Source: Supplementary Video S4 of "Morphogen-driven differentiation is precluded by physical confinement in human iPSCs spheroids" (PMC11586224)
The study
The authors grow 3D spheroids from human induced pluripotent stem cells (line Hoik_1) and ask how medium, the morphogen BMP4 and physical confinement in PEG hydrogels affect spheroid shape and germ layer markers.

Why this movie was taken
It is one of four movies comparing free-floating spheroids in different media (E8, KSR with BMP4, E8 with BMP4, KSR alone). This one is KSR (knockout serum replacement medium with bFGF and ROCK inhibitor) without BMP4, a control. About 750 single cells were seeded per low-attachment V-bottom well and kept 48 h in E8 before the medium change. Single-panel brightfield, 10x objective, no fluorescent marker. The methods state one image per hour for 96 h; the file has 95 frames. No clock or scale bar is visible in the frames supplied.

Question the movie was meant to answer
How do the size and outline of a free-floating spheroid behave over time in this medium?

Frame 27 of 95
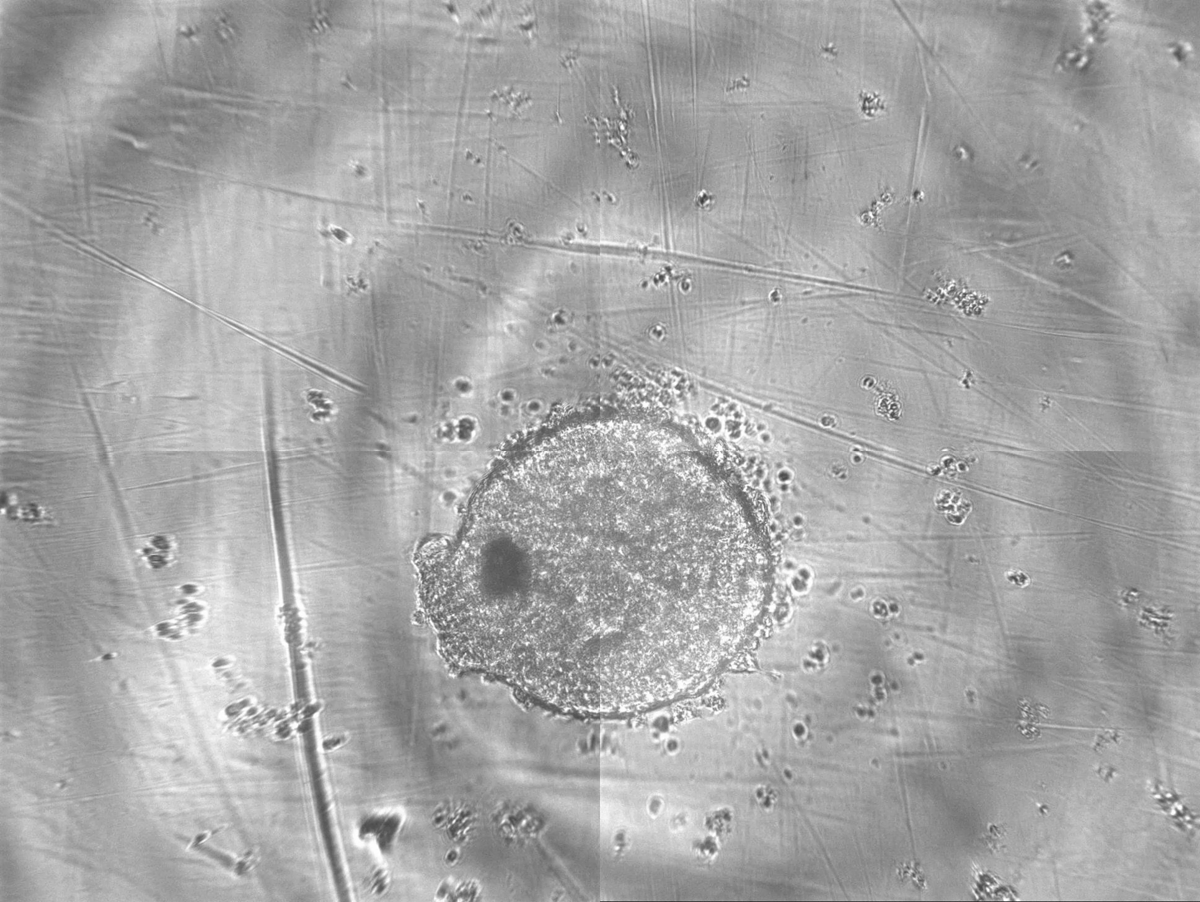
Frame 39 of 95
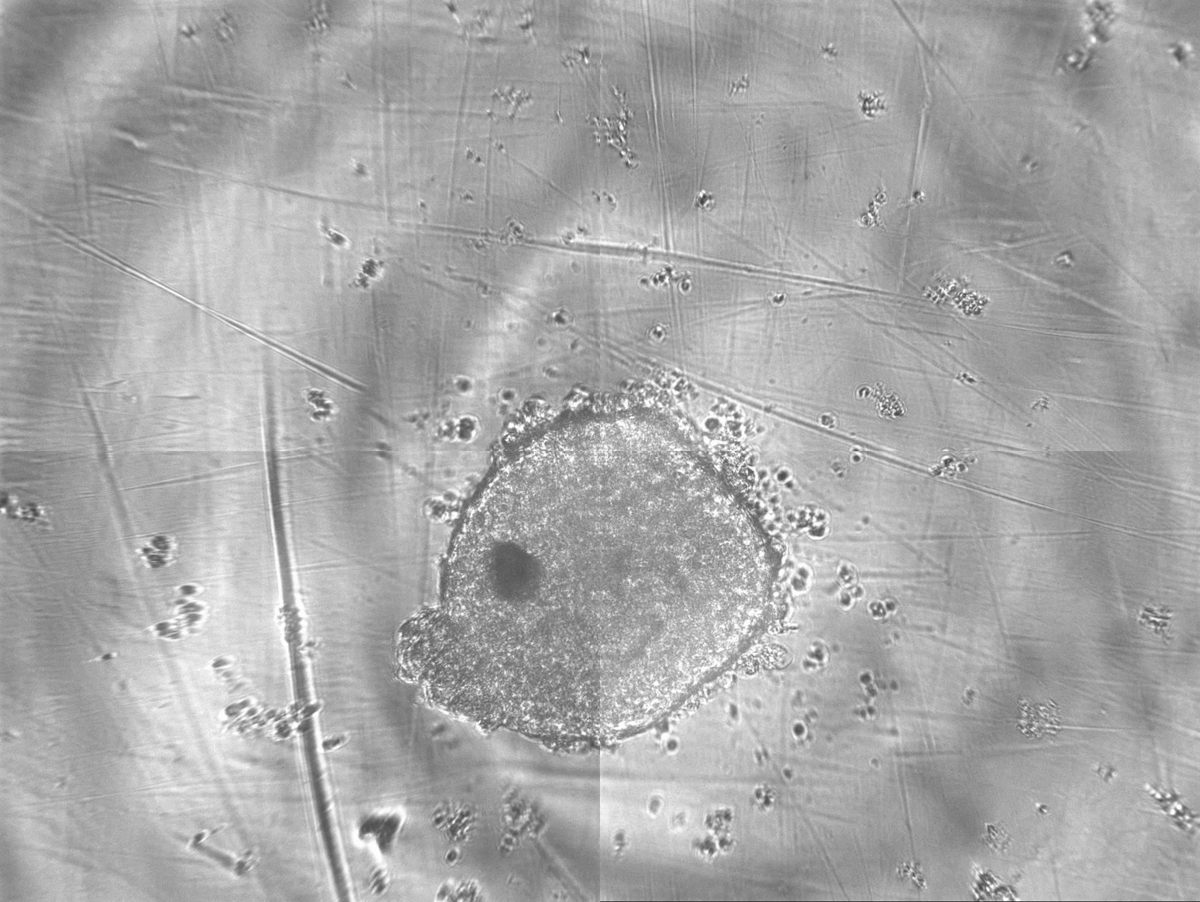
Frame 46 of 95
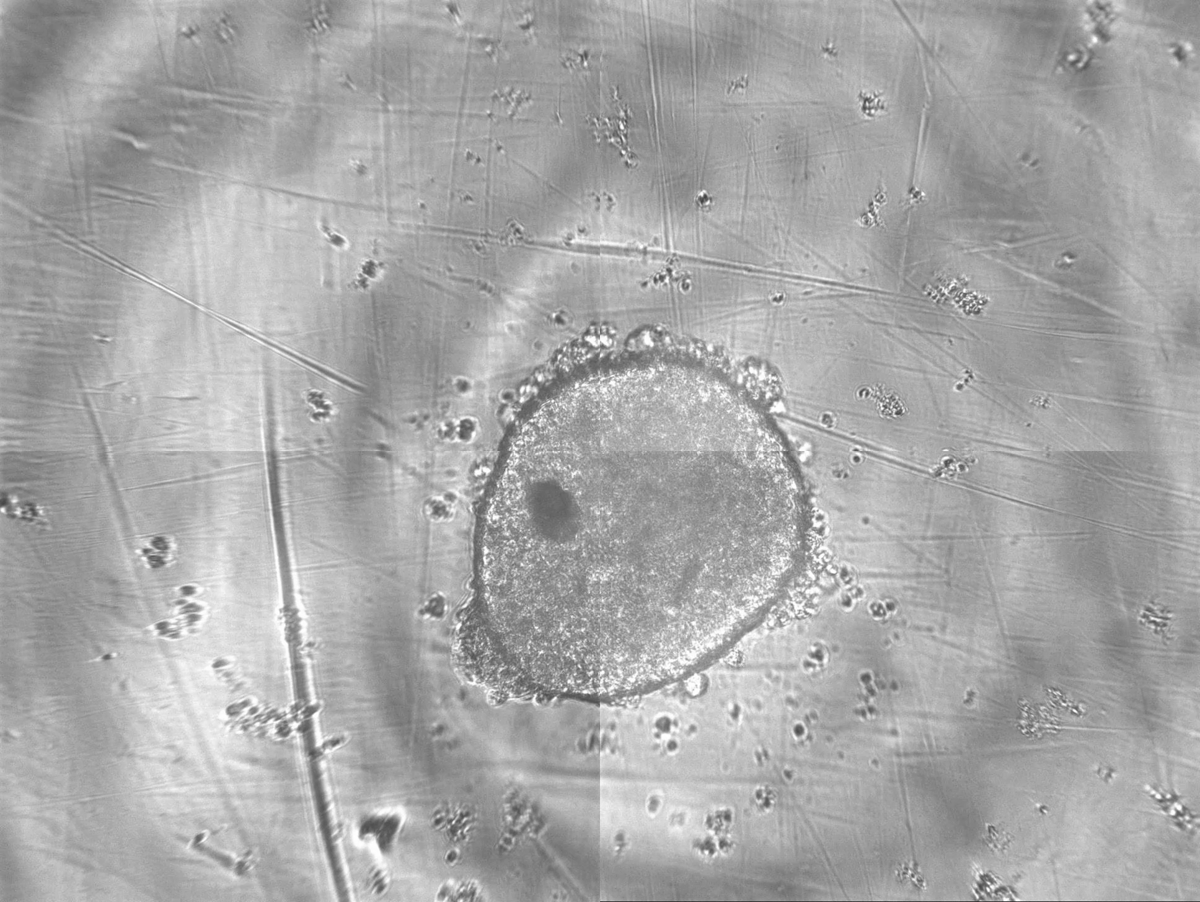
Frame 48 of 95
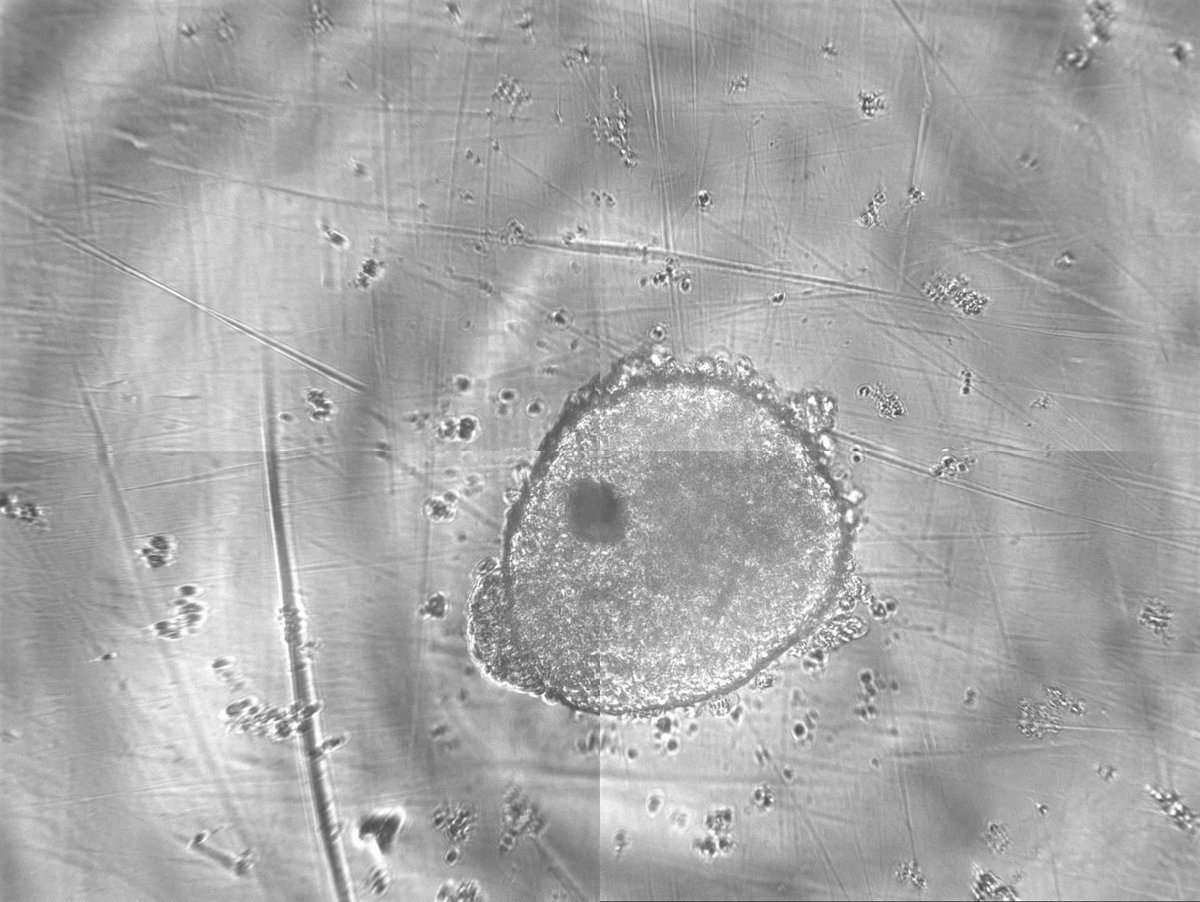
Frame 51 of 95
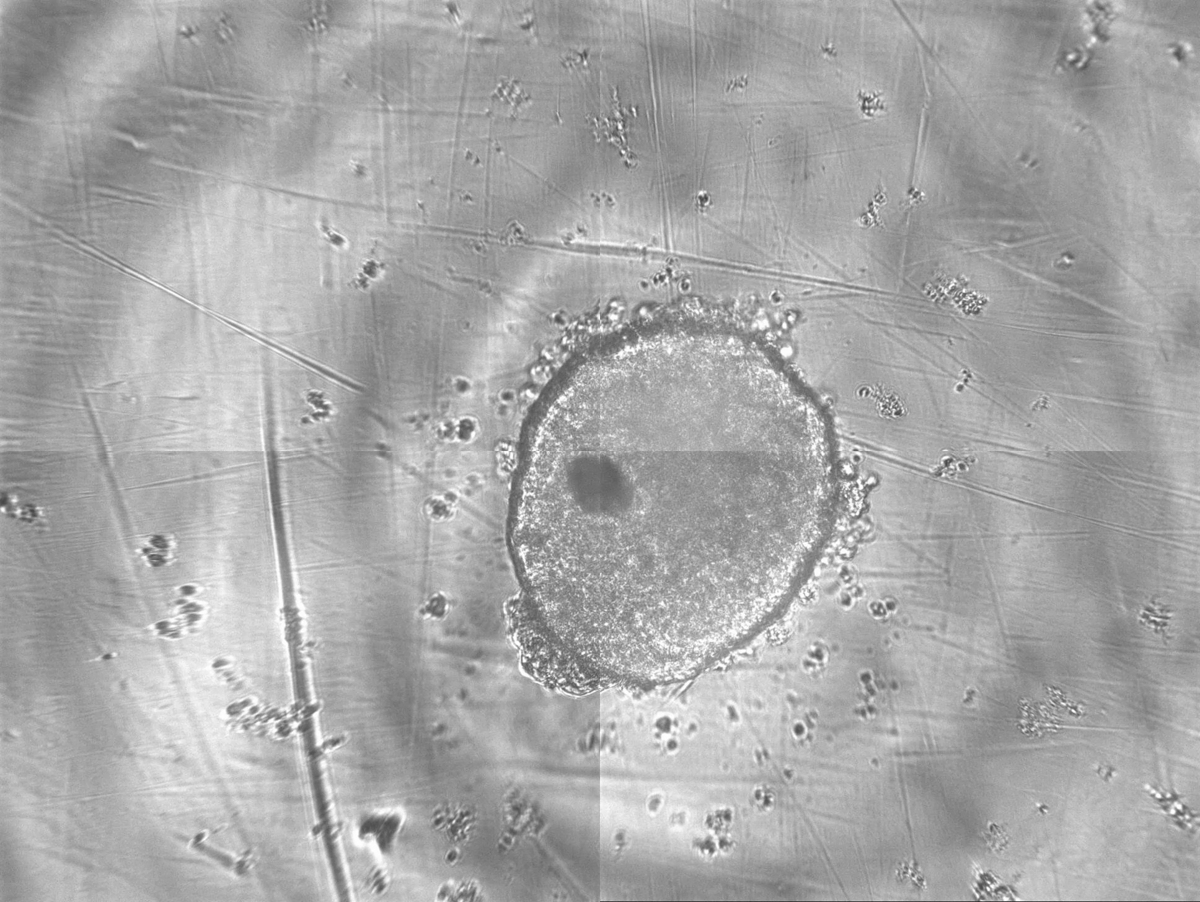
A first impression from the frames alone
One outgrowth matures from a ragged rimless cap into a smooth, necked bud without added BMP4. Seen: a single lobe forms by about frame 27. It stays granular and scalloped through frames 56-74. By frames 92-95 it is rounder and larger, has its own dark rim and joins the body at a notched neck. It is not reabsorbed, and no second bud of similar size forms. Established knowledge: a homogeneous cohesive aggregate tends to round up under surface tension, and tissues with different cohesion or tension can stay demixed. Inference: the lobe may be a distinct tissue domain, so spontaneous symmetry breaking in a BMP4-free control is possible. Unfolding from beneath the body would exaggerate its apparent growth.

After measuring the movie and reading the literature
Stem-cell ball without BMP4 grows one bud
In one movie, a ball of human stem cells kept without added BMP4 grows one lasting side bud, as the paper already reports for 87% of such balls; much of the bud's late "maturing" looks like sliding out from overlap with the body and a change in edge contrast.

What the bud is made of, and why it forms, cannot be tested here: this spheroid has no marker, no tension reading and no 3D volume.

What is seen, in one spheroid, is one lobe that lasts. It bulges beside and below a dark patch at frames 22-27, stays attached while the spheroid tumbles through frames 43-58, and ends as a rounded bud at a notched neck. No comparable second bud forms.

The paper already reports this. It cites this video for a budded morphology in KSR alone, calls the budding spontaneous, and counts 87% of KSR spheroids as budded against none in E8. Its Figure 1B KSR panel is this same spheroid, which also settles the medium label.

The late maturation is weaker. In frames 74-84 the bud's far margin shows inside the body outline, so the two overlap in projection. From frame 74 to 95 the visible protrusion lengthens by 59%, while full length including the hidden part is flat at about 130 px from frame 78 on. Against pure emergence, width rises 11-13% and the uncertain frame 74 length is shorter, about 110 px; modest real growth is possible. The dark rim appears on the left at 92-95 while the right edge goes from dark to bright. Scratches stay equally sharp. Tilt or a height change is the likely reason, by inference. The trace could not show smoothing: 3.3% residual at frame 74, 3.4% at 95.

Evidence for a distinct tissue is thin. One KSR example in Figure 2A has an OCT4-dim side bud next to an OCT4-bright zone, but the E8 example also has an OCT4-dim blob at its edge. The paper states that proliferation is polarised toward the budding area; its KSR picture shows one brighter side without a clear bud.

Of three other movies, one shows a lasting necked side bud: KSR with BMP4, alongside elongation. E8 stays round and E8 with BMP4 shows small bumps. With one movie per medium, a link to KSR is only suggested.

The nearest opened work besides the source is on mouse gastruloids, where a cohesive tip region segregates under a Wnt agonist and aggregates elongate without one after hypoxia. What is left as new is small: the time course of one bud, and a warning that its late enlargement and rim are partly optical.

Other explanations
1. Projection of an already present lobe, no growth: fits flat full length from frame 78 and steady plastic focus. Against: width +11 to +13%, shorter reading at frame 74, and first appearance at 22-27 from a near-round outline. About 15% for the whole event; about 60% that it dominates the late change.
2. Local excess proliferation of the same tissue: the paper's EdU statement supports it, its picture only loosely; no volume or EdU for this bud. About 30% as a main contributor; compatible with the best explanation.
3. Aggregation artefact (second clump, or weak spot at the dark patch): the lobe starts beside the patch; the 87% against 0% count argues against chance as the general cause, not for this one spheroid. About 10%.
4. Stuck loose or dying cells: OCT4-dim blobs occur even in E8, but this bud is compact and moves with the body, unlike the loose clumps. About 5%.
5. Wrong medium label: rejected; the Fig 1B KSR panel shows the same spheroid, scratch, debris and patch (matched by eye).

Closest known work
PMC11586224 (source, opened): nearest; same spheroid and same budding, counted over replicates. What is left: a descriptive time course of one bud, and the caution that its late enlargement and dark rim are partly optical.
PMC9033300 (opened at search passages): mouse gastruloids; an E-cadherin-rich endoderm-like region gathers at one protruding tip, with tension heterogeneity. Same: one tip from one aggregate. Differs: mouse, Chiron; 15 of 20 controls without it stay spherical.
PMC9578691 (opened at search passages): mouse aggregates elongate without exogenous Wnt activation after hypoxia. Differs: mouse, hypoxia, elongation, not a necked bud.
PMC11607688 and PMC4987683 (not opened; abstracts only): autonomous T polarisation in mouse gastruloids; Brachyury onset in embryoid bodies.

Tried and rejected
Texture segmentation of the whole spheroid leaked into debris and scratches; areas discarded. First radial edge finder caught debris and the tile seam: its roughness rose from 1.8 to 10.4 px, opposite to smoothing, but from visible tracing errors, so discarded. Background subtraction with a dynamic-programming contour was better but lies about 6 px outside and jumps onto debris at frame 86; its circle-fit overlap (96 px at 74, 62 at 95) falls as emergence predicts but its circles miss the visible arc, so it is not used. Strip profiles were confounded by the x=600 seam. A search on embryoid-body budding found nothing closer.

